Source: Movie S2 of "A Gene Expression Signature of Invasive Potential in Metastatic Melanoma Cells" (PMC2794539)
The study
The authors profile gene expression in a panel of melanoma cell lines, mostly grown from metastatic tumours of New Zealand patients (the NZM lines). They sort the lines into two groups by expression profile and compare their movement in culture, using scratch and transwell assays.

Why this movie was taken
It is a representative scratch assay for one line, NZM42; a companion movie shows a line from the other group. Untreated cells were grown to confluence in normal medium in a 6-well plate, scratched with a 200 µL plastic pipette tip and filmed on a heated stage on an inverted microscope. It is a single panel of transmitted light, with no fluorescent marker or stain described. The first frame shows the cell-free scratch between cell layers at the left and right edges. Scratch assays were filmed for 3 days; the frame interval is not given and no clock is printed, so the exact time span of this file is unsure. Printed scale bar 500 µm.

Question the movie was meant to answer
Do NZM42 cells move into the scratch, and if so how, and how much does the cell-free area change over time?

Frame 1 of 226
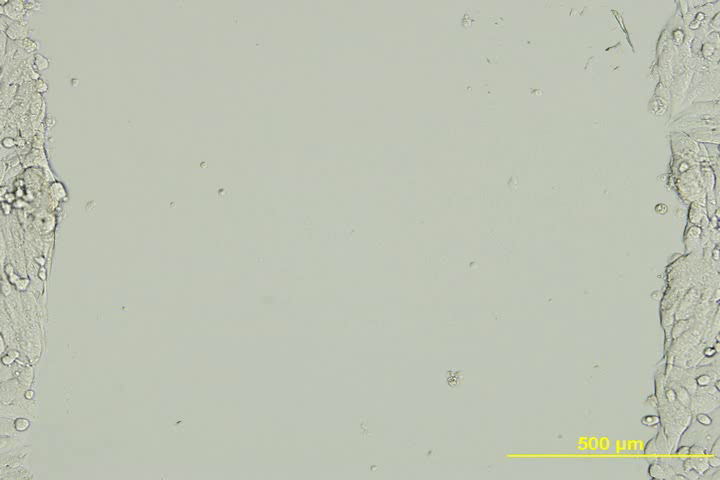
NZM42 melanoma cells, descended from the pigment-making melanocyte lineage, grow attached to plastic and held in check mainly by their neighbours. Scratching removes those neighbours and gives the cells at the cut a free edge. In many cultured cells, that loss of contact prompts Rac- and Arp2/3-driven actin to push out lamellipodia, new integrin adhesions to grip the substrate, and myosin to pull the rear along. Melanoma cells can advance as a connected sheet, leave as single elongated cells, or move as rounded, blebbing cells. The movie will test which of these, if any, NZM42 uses. Division behind the edge could also help fill the space over three days, so closure alone would not prove migration.

For now the culture looks freshly wounded and no response has begun. Two dense layers of flattened, tightly packed, partly spindle-shaped cells face each other across roughly 1.5 mm of bare plastic, many cell lengths wide. Their borders are fairly smooth and steep, without broad lamellipodia, and the thickened, heaped patch on one margin is probably sheet pushed up by the tip. Rounded cells on the layers could be mitotic, dying or loosely attached; a single frame cannot say. The few small particles in the gap are probably debris, leaving almost no cells there to seed it.

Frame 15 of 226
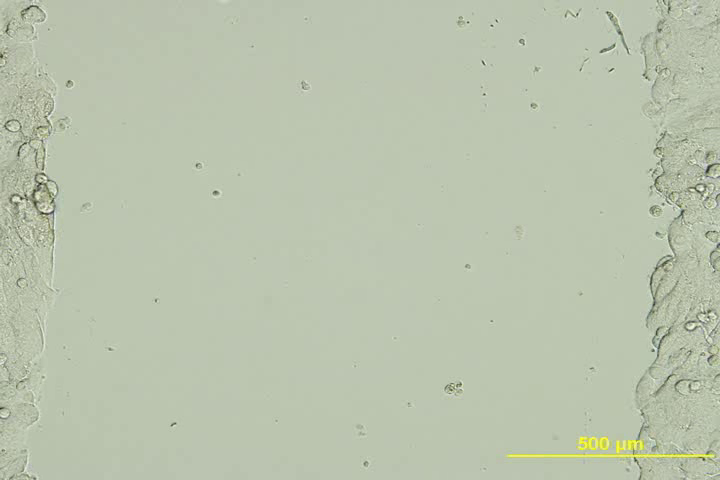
NZM42 cells have begun to answer the free edge, but only by spreading into it while staying joined to their neighbours. Along much of the right margin, the fairly straight border has become a row of broad, smooth, rounded lobes, mostly 10-25 µm further out relative to the particles on the plastic. Parts of the left margin have gained about 15-25 µm, while the stretch beside the heaped patch has hardly moved. Lobes this wide and smooth suggest actin-driven lamellae held by new adhesions, though flattening of cells bunched up by the tip could produce the same small gain.

The cut edges are settling unevenly. The heaped patch on the left has shrunk to a small knot of rounded cells, and on the right a recess that held rounded cells has flattened into a smooth lobe, probably as damaged cells detach and survivors re-spread. The granular, heaped patch just above that recess stays raised, and small rounded bodies gather along its edge, perhaps blebs or dying cells. Many of the initial rounded cells soon disappear, favouring loose or re-spreading cells over mitosis for most of them. No cell has visibly left either layer, so the gap remains almost fully open.

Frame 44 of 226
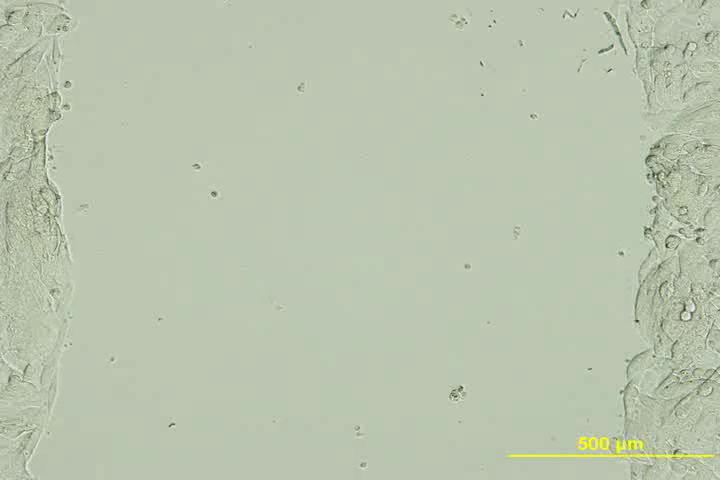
NZM42 cells are still advancing as a cohesive sheet, slowly and unevenly. Many stretches of both margins have gained roughly 30-40 µm, more at the upper left, against a gap of about 1.4 mm. On the right, elongated cells curve around the front of the large lobe and stay joined to it, so neighbour adhesions are probably still restraining the lamellae that pull forward. No cell has set off alone across the bare plastic.

The front also loses ground. A smooth lobe on the right margin vanished early in the interval, leaving a notch with small rounded bodies beside it. That suggests retraction or detachment, perhaps with cell death and blebbing, and cells have only partly refilled it. On the left, the heaped cells have rejoined the sheet or come away.

Behind the right front, a rounded cell is followed by a bright pair in the same place, probably a division, though dying fragments could look similar. Proliferation may therefore be contributing to the advance.

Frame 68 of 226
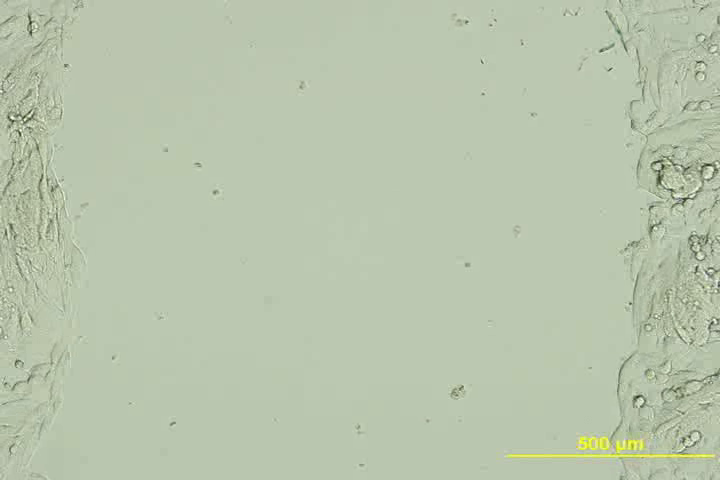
NZM42 cells are repairing their ragged front and still creeping forward as a joined sheet. On the right, cells have largely refilled the notch left by the lost lobe, and thin, smooth-edged lamellae now extend in front of the crowded cells beside it. That stretch and the recess above it gained roughly 20-40 µm, while the neighbouring large lobe gained only about 10 µm. Actin-driven spreading from the notch's sides is the likely mechanism, since the flat sheet advances while a granular cluster, probably a dead cell's remains, stays at its outer edge.

Just behind the front, rounded cells have gathered into a raised clump, perhaps by crowding and contraction. The earlier bright pair no longer stands out within a few frames, which fits daughters re-flattening better than lingering dead fragments. New rounded pairs elsewhere may be further divisions.

On the left, elongated cells lie mostly parallel to the edge, and only one bulge gains about 30 µm. No cell has broken away, and the gap remains nearly 1.4 mm wide.

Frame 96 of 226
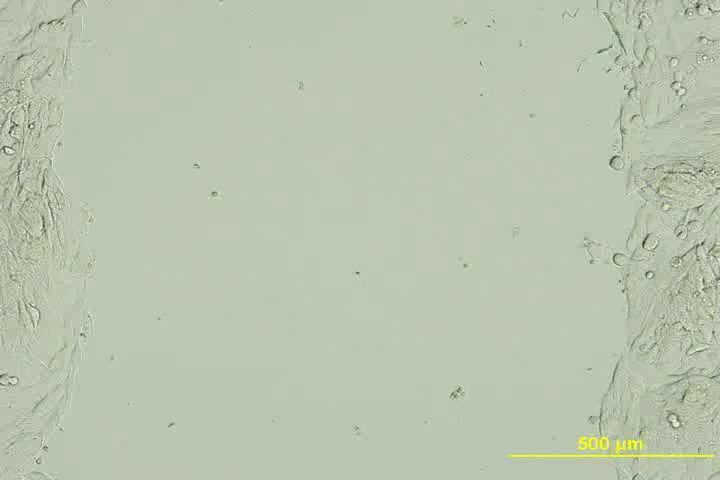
NZM42 cells are still widening the sheet at both margins. The large lobe low on the right and the stretch near the top of that side each gained about 35-50 µm, the upper left nearer 20-30 µm, while the left front just below that barely moved. The leading cells stay joined and stretched along the edge, which fits lamellae pulling against neighbour adhesions.

The raised clump behind the right front stayed heaped through the middle of the interval and relaxed by about two-thirds of the way into a flat, granular patch, probably as its cells re-adhered and spread, though some may have detached. Large, smooth rounded cells then appeared in the thin sheet below it. Mitosis is a good candidate, but separating daughters are not clear.

The granular cluster beside them rode on a pointed protrusion, then moved some 60 µm into the gap, so it is not the fixed landmark I took it for. It could be shed remains or material carried by a thin, extending cell. No clearly migrating single cell has left, and the gap is still about 1.3 mm.

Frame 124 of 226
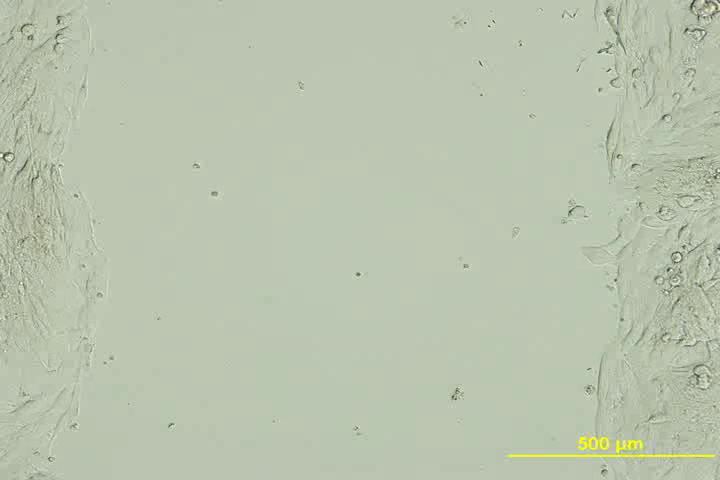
One NZM42 cell at the right front has now polarised straight into the gap while still tethered to the sheet. The rounded cell beside the granular cluster spread early in the interval, first reaching toward the cluster as a narrow process, then opening by mid-interval into a thin fan that now projects roughly 80-90 µm. Such a fan fits an actin-driven lamella, with a contractile, still-adherent rear probably holding it back. It hints at a leader cell, but no neighbours follow it as a stream.

The cluster, including a rounded body, separated from the fan and moved about 100 µm away along and into the gap. It could be a rounded, moving cell or loosely attached debris; without visible spreading, I would not call it migration.

Other rounded cells near this edge flattened early, fitting mitotic exit or re-adhesion. Elsewhere the joined front gained mostly 10-30 µm, nearer 40 µm at the upper left, leaving about 1.25 mm open.

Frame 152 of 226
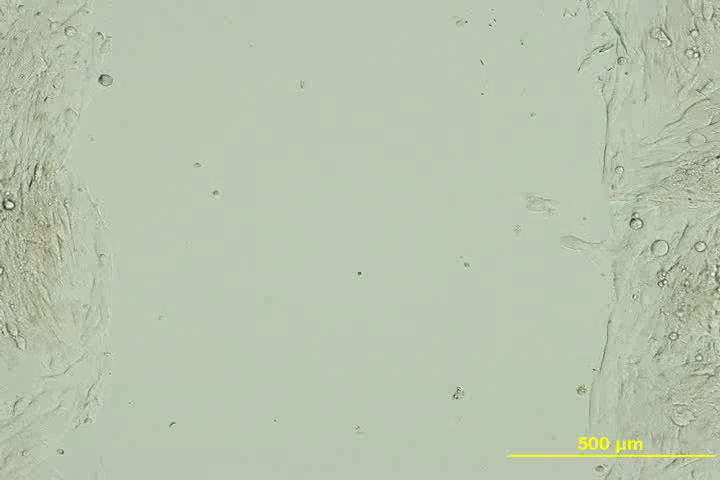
One NZM42 cell has now become independent of the sheet, though probably without crawling most of the way. The cluster in front of the right margin, which I had left as possible debris, balls up and drifts slightly toward the sheet, then puts out processes and re-spreads as a flat, elongated cell about 100 µm further into the gap. It covers nearly all of that distance between two consecutive images, then stays put while spreading. Re-adhesion shows that the cluster includes a living cell, but so abrupt a jump fits a loosely held cell carried to a new place better than steady migration. The tethered fan beside it lengthens by about 50 µm and narrows to a blunt process, as if its actin-driven front is advancing while its rear stays attached.

The sheet itself advances collectively, refilling the recess above the fan while gaining mostly 10-20 µm elsewhere. A brief, even pair inside the left layer is probably a division, and a large, smooth cell rounding in the thin right sheet is a mitosis candidate. By contrast, a cell near the recess stays round through most of the interval, so loose attachment or death fits better. Another round cell leaves the left layer and slides along its edge without spreading.

Cells deep in the layers, most clearly on the left, start to darken, absorbing short wavelengths most. That fits new melanin, though piling up of cells could add to it. About 1.2 mm remains open.

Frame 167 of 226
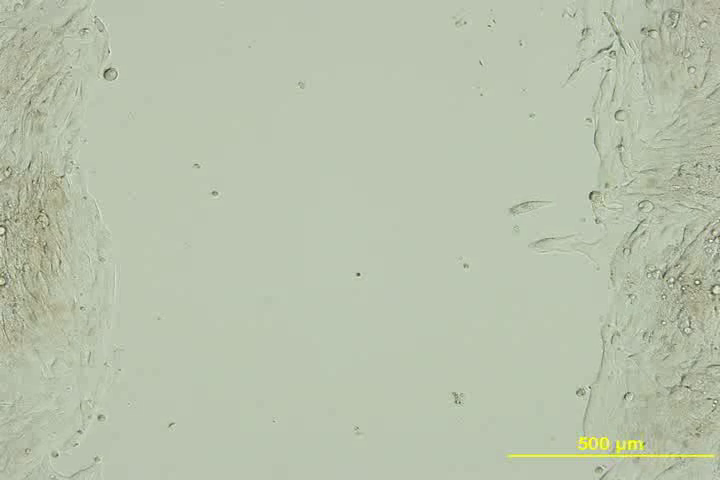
Two NZM42 cells on the right are now moving into the gap faster than the sheet. The lone cell trims its broad, flat outline to a spindle and its leading end gains about 35-40 µm. That shape, with the cell body forward and a tapered tail, fits front-rear polarity: actin-driven protrusion ahead and myosin-driven retraction behind.

The tethered leader gains about 75 µm, its steadiest advance yet. By mid-interval a triangular spread element bridges it to the sheet, probably a follower cell still joined to it, though a forked tail of the leader could look similar. If it is a follower, it weakens my earlier view that none came after the leader. Higher on that margin, an elongated cell extends its tip roughly 50 µm.

A rounded cell moves more than 100 µm to and along the right edge without spreading, which supports loose attachment or death over mitosis. Elsewhere the joined front gains only about 15-25 µm, leaving roughly 1.15 mm open.

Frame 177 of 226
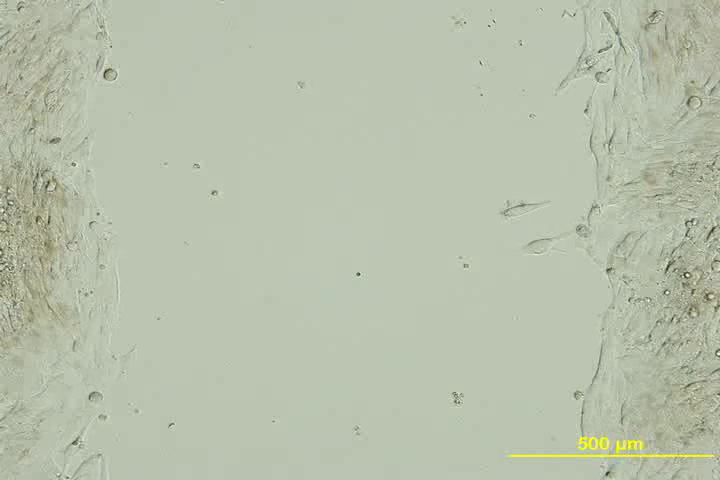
The two front-running NZM42 cells slow down and spend the interval reshaping rather than travelling. The lone cell pushes its leading end only about 20 µm further while its tapered tail stays nearly in place, so it lengthens: protrusion goes on, but rear release lags, probably because tail adhesions hold. The leader gains barely 10-15 µm as the broad triangular bridge behind it thins to narrow strands. That favours a stretched, retracting tail over the follower I proposed, and the leader may be about to detach, though a faint link to the sheet persists.

The rounded cell on the right margin moves another 80 µm or so, then stops at the base of that link. A thin strand trails from it to the sheet, so it is probably still anchored. A different round cell higher up quickly flattens, fitting mitotic exit or re-adhesion. Inside the upper left layer, a large round cell becomes an even pair, probably a division.

The pigment-like darkening is now plain deep in both layers, while cells at the fronts stay pale. On the left, a spindle-shaped tip emerges and the lowest stretch fills outward. Elsewhere the joined front gains 10-20 µm, leaving about 1.15 mm open.

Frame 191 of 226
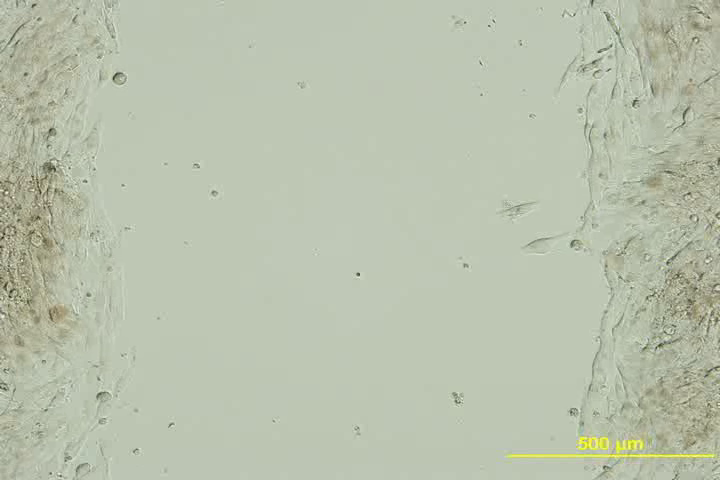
The lone NZM42 cell is now letting go at the rear. Its tapered tail shortens by about 25 µm while its leading end gains less than 10 µm and breaks into short, branching projections. This fits my suggestion that tail adhesions were holding it back, with myosin probably completing the retraction. The ragged front may be a cell exploring or turning, rather than one driving straight ahead.

The leader stalls and stays tethered. The thin membrane below its base withdraws early, but its tail still runs back to the rounded cell and the strand beside it. That rounded cell shifts about 40 µm, mostly along the margin and only slightly outward, so it is not being drawn into the gap. Detachment therefore looks less imminent than I suggested. The protruding cells higher on the right briefly bunch into rounded bodies, then re-elongate without net gain.

Inside the right layer, short-lived even pairs of rounded cells appear at different places, most likely divisions. The upper left front gains about 10-25 µm and the rest mostly 0-15 µm, leaving roughly 1.1 mm open.

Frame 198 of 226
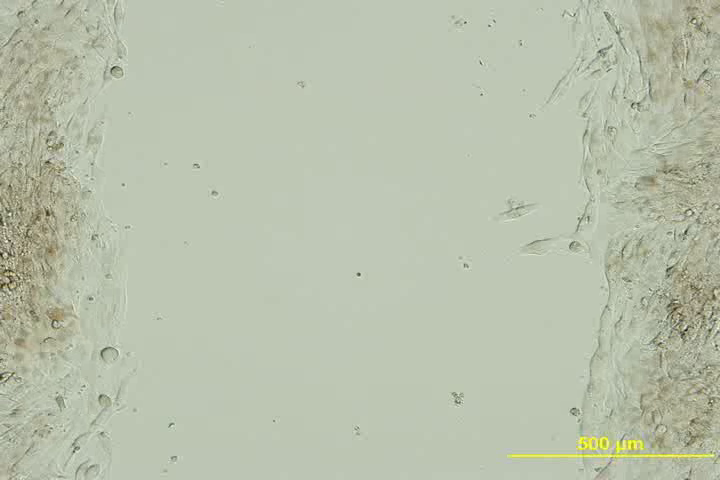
On the left, an NZM42 cell just behind the sheet's margin appears to be preparing to divide. A flat cell near the edge balls up within a few frames and stays large and smooth, as expected when mitosis loosens adhesions and raises cortical tension, though its daughters have not appeared. Just below it, a second rounded body appears against a cell that was already round, but the first cell does not shrink as a dividing cell would. The newcomer is more likely part of the adjoining spindle-shaped cell rounding up, so this looks like two neighbours side by side rather than a division. The long-lived round cell then draws out briefly into a teardrop, perhaps trying to re-adhere. Spindle-shaped cells still line the edge.

On the right, the highest elongated cell extends a thin tip by about 40-50 µm, with some back-and-forth, while its rear stays in the sheet. The leader gains nothing and remains tethered; the rounded cell at its base gains a flattened skirt, suggesting re-adhesion. The lone cell's branched front resolves into one narrow tip, perhaps as it re-polarises, with little displacement. Most of the joined front gains no more than 10-15 µm, leaving about 1.1 mm open.

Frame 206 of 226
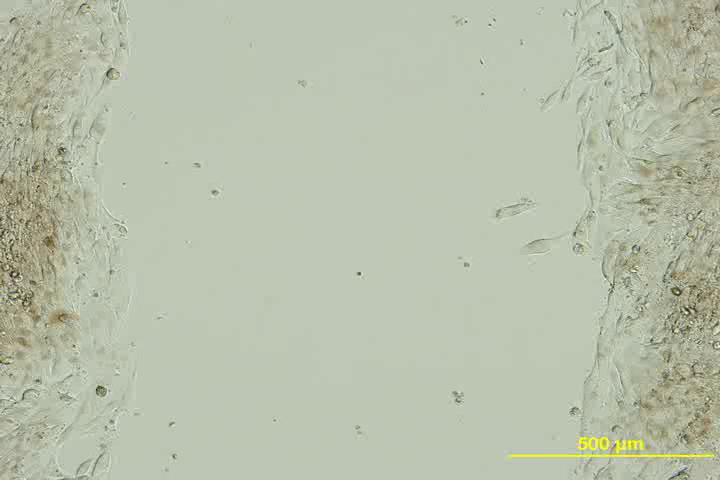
The NZM42 sheet gains a cell near its left edge by division. The large rounded cell I suspected was in mitosis splits into an even pair early in the interval, and the pair soon flattens beyond recognition, as expected when daughters rebuild adhesions after cytokinesis. So proliferation does supply cells close to the front. The long-lived round cell below loses its teardrop shape, rounds again and stays small and dark; loose attachment or death is possible.

On the right, the leader makes no headway. The thin membrane linking it to the rounded cell withdraws, leaving a fine tail joined to a broadening cell at the sheet's edge, so it remains tethered. The lone cell swaps its pointed front for a blunt, broader one, with almost no displacement. The highest elongated cell thickens near its tip, probably as its body moves forward or the tip spreads.

Both layers keep darkening, almost entirely behind the line of the original cut; the cells occupying newly covered plastic remain pale. In other metastatic melanoma lines, melanin and tyrosinase rise with crowding (PMC2001511), so crowded NZM42 cells may be pigmenting while spread front cells do not. The left front gains roughly 5-10 µm in places, leaving about 1.1 mm open.

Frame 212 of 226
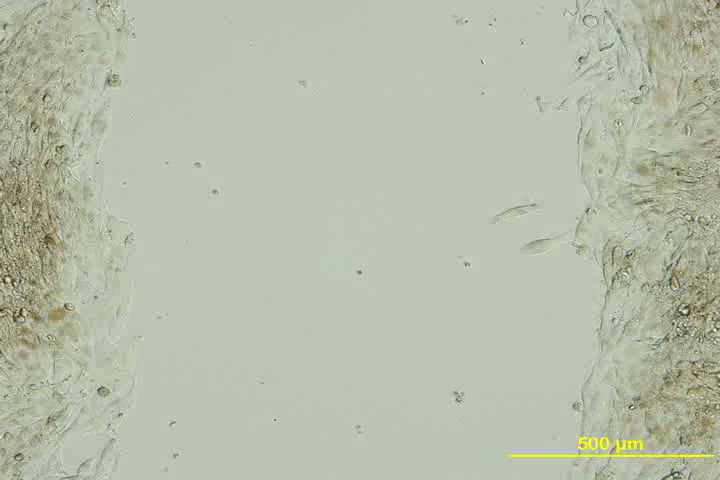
NZM42 cells at the front are mostly changing shape rather than gaining ground. The lone cell draws out from its blunt form into a thin spindle, lengthening from roughly 95 to 120 µm as both ends extend while its centre hardly moves. Protrusion at both ends without net travel suggests its front-rear polarity is not stable. The leader stays put on a faint tail. The rounded cell at its base flattens, probably re-adhering and leaving the tether anchored.

Higher on the right, the elongated cell loses its thick, continuous outline, leaving only faint contours between its tip and the sheet. It may have spread very thin or be withdrawing its link; I cannot tell which.

On the left, the lobe midway down advances about 15 µm as its taut, concave upper edge softens, fitting tension release or thin lamellar spreading. Two round cells there stay round throughout, favouring loose attachment or death over mitosis. A large, smooth cell newly rounds up near the top of the right margin, possibly for division. About 1.1 mm remains open.

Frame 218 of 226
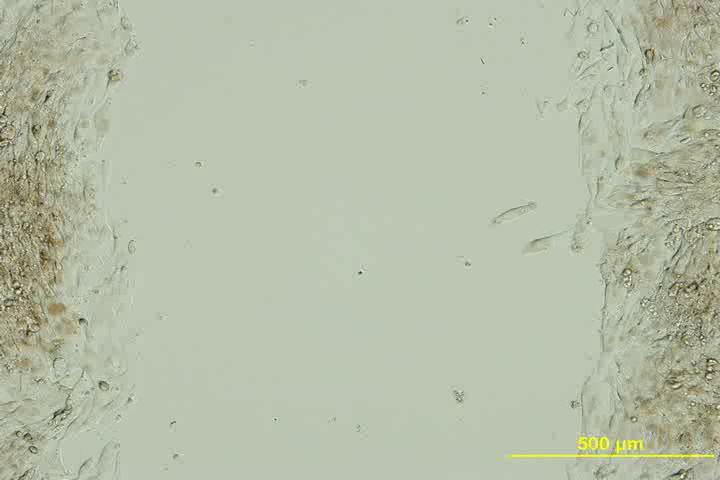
NZM42 cells hold their front almost still over this interval, and the activity is local tension and adhesion turnover. The lone cell shortens from roughly 120 to 105 µm, mostly by drawing in its sheet-facing end, and keeps small flared tips at both ends. That suggests opposing adhesions with myosin tension between them, supporting unstable polarity rather than directed crawling. The leader's tip slips back slightly, by less than 10 µm. The cell at its base narrows as the thin membrane below it fades, probably from retraction, so the tether looks less firmly anchored than I suggested. The elongated cell above keeps its tip in place.

The large round cell high on the right briefly becomes an irregular bright group, then leaves smaller round bodies; division is possible, but so is blebbing death. On the left, one round cell shifts about 45-50 µm without spreading, and two others stay round, again favouring loose attachment or death. About 1.1 mm remains open.

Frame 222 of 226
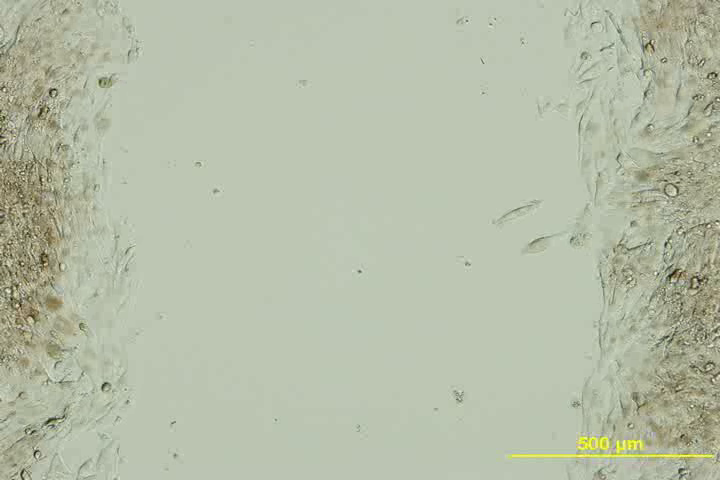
NZM42 cells keep reshaping, and neither margin gains measurably, leaving about 1.1 mm open. The interval is so short that even the earlier pace would add only a few micrometres, so this does not show that the front has stopped. The lone cell re-extends its sheet-facing end by roughly 15 µm while the gap-facing end finishes almost where it began. It has largely undone its last shortening, so protrusion and retraction are probably alternating between two anchored ends without a stable front.

The leader's tip holds still on its tail. The cell at its base broadens from a narrow shape into a rounded, granular one, perhaps as tension or adhesion shifts, but the tether survives.

Deeper in the right layer, a bright cluster becomes a closely apposed pair and then flattens almost out of view, fitting division and re-spreading, though blebbing death is not excluded. A large, smooth cell rounds up at the end of the interval, a good candidate for mitosis. On the left, a rounded cell at the edge quickly disappears by re-spreading or detaching, while others stay round. Proliferation therefore seems to continue.

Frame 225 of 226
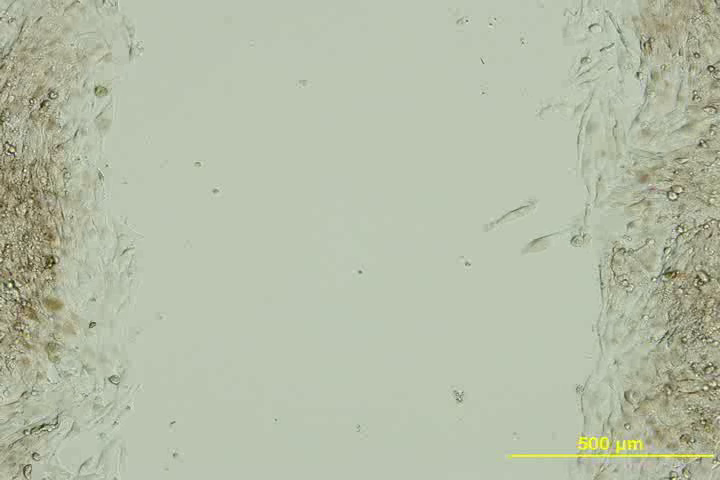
NZM42 cells end the movie still dividing and shuffling, with most of the wound unhealed. Deep in the right layer, the large rounded cell I flagged as a mitosis candidate becomes two smaller, closely apposed round cells by the middle of the interval. This supports division, though the daughters have not yet re-spread.

The lone cell moves its gap-facing end about 25-30 µm outward while its sheet-facing end follows by roughly 10-15 µm. Protrusion with partial rear release gives it a small net step, so its polarity is not wholly stalled. The leader's tip stays put, and the cell at its base rounds up without breaking the tether.

On the left, a persistently round cell shifts about 20 µm and flattens into a tapered oval, so calling it loose or dying now looks doubtful. A smaller, dark neighbour shrinks, probably dying. The left front gains at most 10-15 µm in places, leaving about 1.1 mm open: slow cohesive advance, with very few single-cell departures.

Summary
NZM42 cells respond to the scratch mainly as a slowly spreading, cohesive sheet. Losing neighbours on one side probably allows actin-driven lamellae to extend, while adhesions between cells hold the front together. No clock is printed. About every third frame repeats the one before, so the 226 frames hold 151 distinct images; over the stated three days, that would be roughly one every half hour.

The fresh edges soon settled and pushed out broad lobes (frames 1-15), then advanced unevenly, with local retraction and refilling (frames 15-96). One tethered leader polarised into the gap by frame 124. A rounded cell in a nearby cluster shifted about 100 µm between two images, too abruptly for steady crawling, and re-spread as a free cell by frame 152. The leader gained most up to about frame 167, then stalled on its tail, while the lone cell mostly lengthened and shortened. Rounding, pairing and re-flattening point to continuing division, clearest at frames 198-206 and 218-225. From about frame 138, the layers behind the original cut darkened progressively.

Each margin gained roughly 200 µm overall. The gap narrowed from about 1.5 to 1.1 mm, leaving nearly three-quarters open.

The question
Yes, NZM42 cells enter the scratch, but slowly and mostly as joined sheets from both sides. Frames 1, 96 and 225 show the gap at about 1.5, 1.3 and 1.1 mm, so the cell-free area falls by roughly a quarter and never closes. Closure averages about 2.6 µm per distinct image for both edges together, or some 5 µm per hour if images are half-hourly. It is fairly steady apart from a slow spell (frames 44-68) and perhaps a slowing near the end. Single-cell departure is rare: one free cell and one tethered leader (frames 124-177), with little net progress afterward. In the companion movie, NZM09 cells instead scatter individually across their gap.

The movie answers whether, how and how much clearly for this field. It answers only partly what drives the advance, because migration, spreading and division all occur and proliferation was not blocked. Without a stated frame interval, speed is uncertain. One field cannot represent the line or its group.

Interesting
1. The layers darken with pigment-like material, from about frame 138 to the end, while bands roughly 150 µm wide at the fronts stay pale (frame 225). Short-wavelength absorbance rises about four- to fivefold in the densest regions, and the dark zone ends near the original cut, so cells on newly covered plastic are the pale ones. NZM09 shows no comparable darkening. In two other metastatic melanoma lines, melanin and tyrosinase rise with cell density (PMC2001511), so crowding may switch on pigment here. The darkening is clear, but melanin is only probable; multilayering could contribute. Test with Fontana-Masson staining, tyrosinase and MITF imaging, and density-controlled cultures.

2. The leader stalls from about frame 177 with its tail still attached. Neighbour adhesion may be restraining it, or its own protrusion may have failed. Confidence is moderate for the tether, low for the cause. Test by laser-cutting the tail, or by perturbing N-cadherin or myosin.

3. Divisions continue while the gap closes by only about 10 µm (frames 212-225), roughly half the average pace. New cells may be absorbed by crowding or balanced by loss, but this stretch is only nine image steps, so confidence is low to moderate. Test with nuclear tracking, a death reporter and mitomycin C, comparing front advance with cell number.

